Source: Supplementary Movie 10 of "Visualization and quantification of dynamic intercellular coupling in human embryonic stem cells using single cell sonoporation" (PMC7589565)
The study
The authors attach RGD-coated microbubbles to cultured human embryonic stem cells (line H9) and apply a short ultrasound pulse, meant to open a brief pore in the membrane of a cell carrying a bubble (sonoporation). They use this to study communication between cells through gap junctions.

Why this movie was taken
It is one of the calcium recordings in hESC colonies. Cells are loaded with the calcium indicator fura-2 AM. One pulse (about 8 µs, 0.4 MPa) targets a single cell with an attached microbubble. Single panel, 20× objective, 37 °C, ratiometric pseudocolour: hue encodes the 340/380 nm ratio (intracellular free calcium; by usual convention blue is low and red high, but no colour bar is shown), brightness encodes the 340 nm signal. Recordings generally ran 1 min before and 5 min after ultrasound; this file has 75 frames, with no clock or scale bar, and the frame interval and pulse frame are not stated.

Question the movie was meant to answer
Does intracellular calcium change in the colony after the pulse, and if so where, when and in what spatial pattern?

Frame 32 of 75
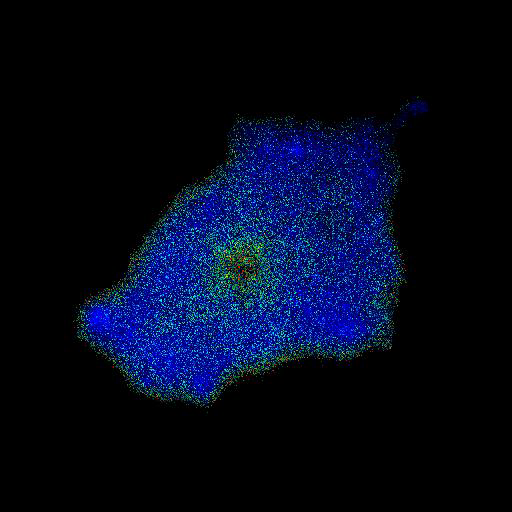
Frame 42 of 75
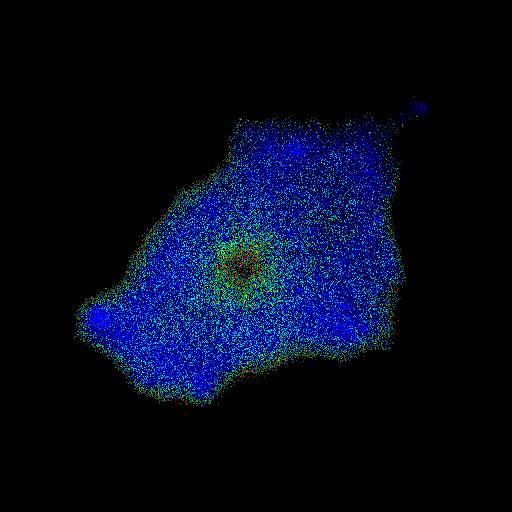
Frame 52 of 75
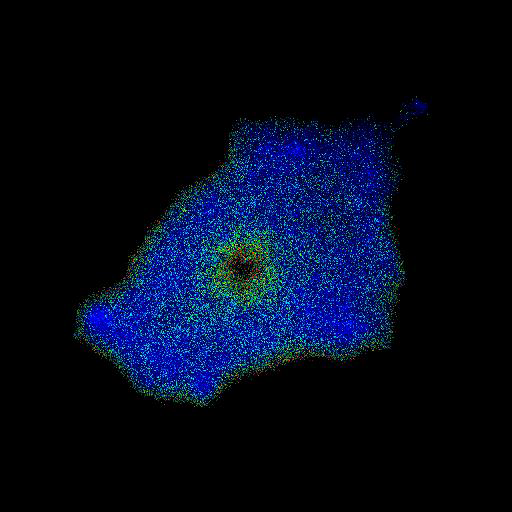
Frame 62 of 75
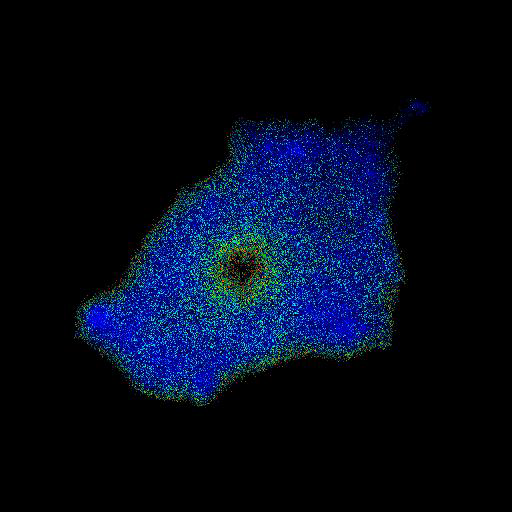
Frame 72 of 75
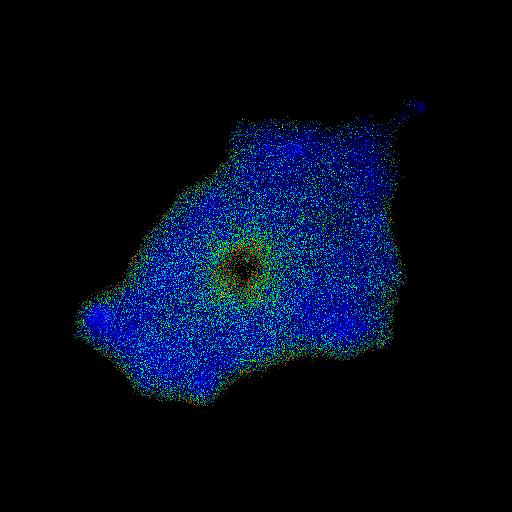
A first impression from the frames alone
Slow second phase: a ring of raised calcium widens around the wound, then stops, without relaunching the wave. Frames: after a flat interval near frames 24-32, intermediate and high ratios spread outward around the focus until about frame 62, then hold. Cells in the ring keep most of their dye. Equally dim parts of the margin do not reach such ratios, so scarce dye is an unlikely cause. Known: calcium can enter coupled neighbours from a damaged cell, and high calcium can close connexin 43 channels. Inference: neighbours take up calcium through junctions still open to an unsealed cell, or suffer delayed mild injury, and the ring stops where pumping or junction closure balances the influx. High calcium held at the focus for some 50 frames recruits no new wave. This suggests the first wave depended on a brief trigger, or that neighbours became refractory.

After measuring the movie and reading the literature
Calcium around one injured cell rises again
In one stem-cell colony, after the fast calcium wave from an ultrasound-injured spot had passed, the calcium signal just around that spot slowly climbed again and then levelled off, mostly getting stronger in place rather than spreading outward; why it did so was not tested.

What cannot be tested comes first. No junction blocker, calcium-free medium, viability dye or raw 340/380 images exist for this movie, so the cause of what follows is inference, and it rests on one focus in one recording.

When a microbubble is popped on one stem cell, the colony flashes with calcium and recovers, except close to the target. There, 13-25 um away, the ratio index falls from 0.58 to 0.18-0.19, stays low for about eight frames and then climbs to 0.30-0.34. All eight of eight sectors rise. A ramp that stops near frames 56-64 clearly beats a straight line in four of eight radial bins. The timetable is not sharp: the flat interval is not proven in every bin, and six of eight sectors still gained a little after frame 60.

The first reader's 'widens' is mostly a threshold effect. The R = 0.2 contour moves 10 px (7 um), but scaling the early profile by 1.88 in place puts it within 1 px of where it ends. Decay length changes from 13.5 to 14.7 px, against 16.6 px for a simulated 10 px shift, so a few pixels of spread remain possible. With no clear front to halt, junction closure is not needed.

At r 26-38 px this looks like calcium: 340 brightness barely changes and equally dim margin reads only 0.07-0.09. Closer in, dye is still being lost, so the inner rise is mixed, and the black core's colour should not be read as calcium.

Repetition is thin. The strict sequence of wave, trough and second rise recurs weakly at the one site measured in Movie 6. In Movie 9, two of three boxes beside the target rise late, but they had skipped the first wave, one later fell, and early-recruited cell 2 shows no clear second rise. Movie 11 shows a single slow rise. Untouched cells in Movies 7 and 8 looked unchanged by eye.

I favour a target that failed to reseal and loaded its surroundings with calcium until removal balanced supply, at about 60%. Mild injury to those surroundings is the main rival, at 27%. The lack of a second wave is real but does not tell a brief trigger from refractoriness.

The paper prints the ring in Fig. 9A without comment, plots a cell outside it in Fig. 9E, and plots related late rises in Fig. 8C as wave propagation. Transient wave plus persistent wound edge is known from scratch wounds (PMC5982755). What remains new is the dip, slow climb and levelling with a nearly fixed profile around a single target.

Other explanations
(1) Surroundings mildly wounded by the same bubble, with their own lasting or delayed leak: 27%. For: relative dye in the ring is down 8%, mostly by frame 30; inner bins keep losing dye; PMC5982755 shows persistent wound-edge calcium needs external calcium. Against: requires a rise starting about 20 frames after the pulse. Not testable without a viability dye here.
(2) Ratio artefact from dye loss, background or noise: 8% as the whole cause at r 26-38 px, likely a contributor at r < 20 px, and the core colour should not be read as calcium. For: dim margin reads up to 0.19 before the pulse. Against: matched margin 0.07-0.09; medians and brightness-weighted means rise as well (0.162 to 0.331 and 0.198 to 0.348 at 26-32 px). 
(3) Optical halo from the emptying core: 5%. For: fixed profile shape. Against: estimated 380 loss (V/R) in r 20-26 px, 432 to 235, exceeds that in the core, about 150 to 50; the core goes on dimming after the ring levels. V/R is only approximate. 
(4) Focus drift or movement: under 2%.
Separately, as a description: true outward spread of more than a few px, about 10%.

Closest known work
Nearest, opened: PMC5982755, scratch-wounded MCF-7 monolayer. Same: transient neighbour wave plus calcium persisting at the wound edge, up to 50 min, also in PI-negative cells, dependent on external calcium. Differs: described as persistence, not as trough, climb and plateau. What is left as new is that time course and the nearly fixed profile, around a single microbubble target in hESCs.
PMC8476025, opened: fly laser wounds; calcium enters torn cells and reaches neighbours through junctions within 15-20 s over a roughly constant 20 um; an independent second calcium response is cited but I did not open that paper, and it could reduce the novelty.
PMC7771078, opened: single-cell laser death gives slow sustained spread in coupled cardiomyocytes, a fast transient in fibroblasts. Differs: split by cell type.
PMC3629559, PMC4496347: seen in search results only. PMC7589565: source, opened.

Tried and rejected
Dye scarcity as the whole cause, by intensity-matched margin: rejected for r 20-38 px, not for the core or r < 20 px. Halo, by comparing estimated 380 loss in ring and core: disfavoured. Drift and focus: none. Moving front, by profile shape, in-place scaling and a synthetic 10 px shift: a 10 px front is disfavoured, a few px not excluded. Single stray cell: rejected, 8 of 8 sectors rise. Movie 9 as a strict repeat: rejected, because its late risers had skipped the first wave. Could not be run: single-cell steps in the ring (noise), true 340/380, viability, junction block, second pulse.

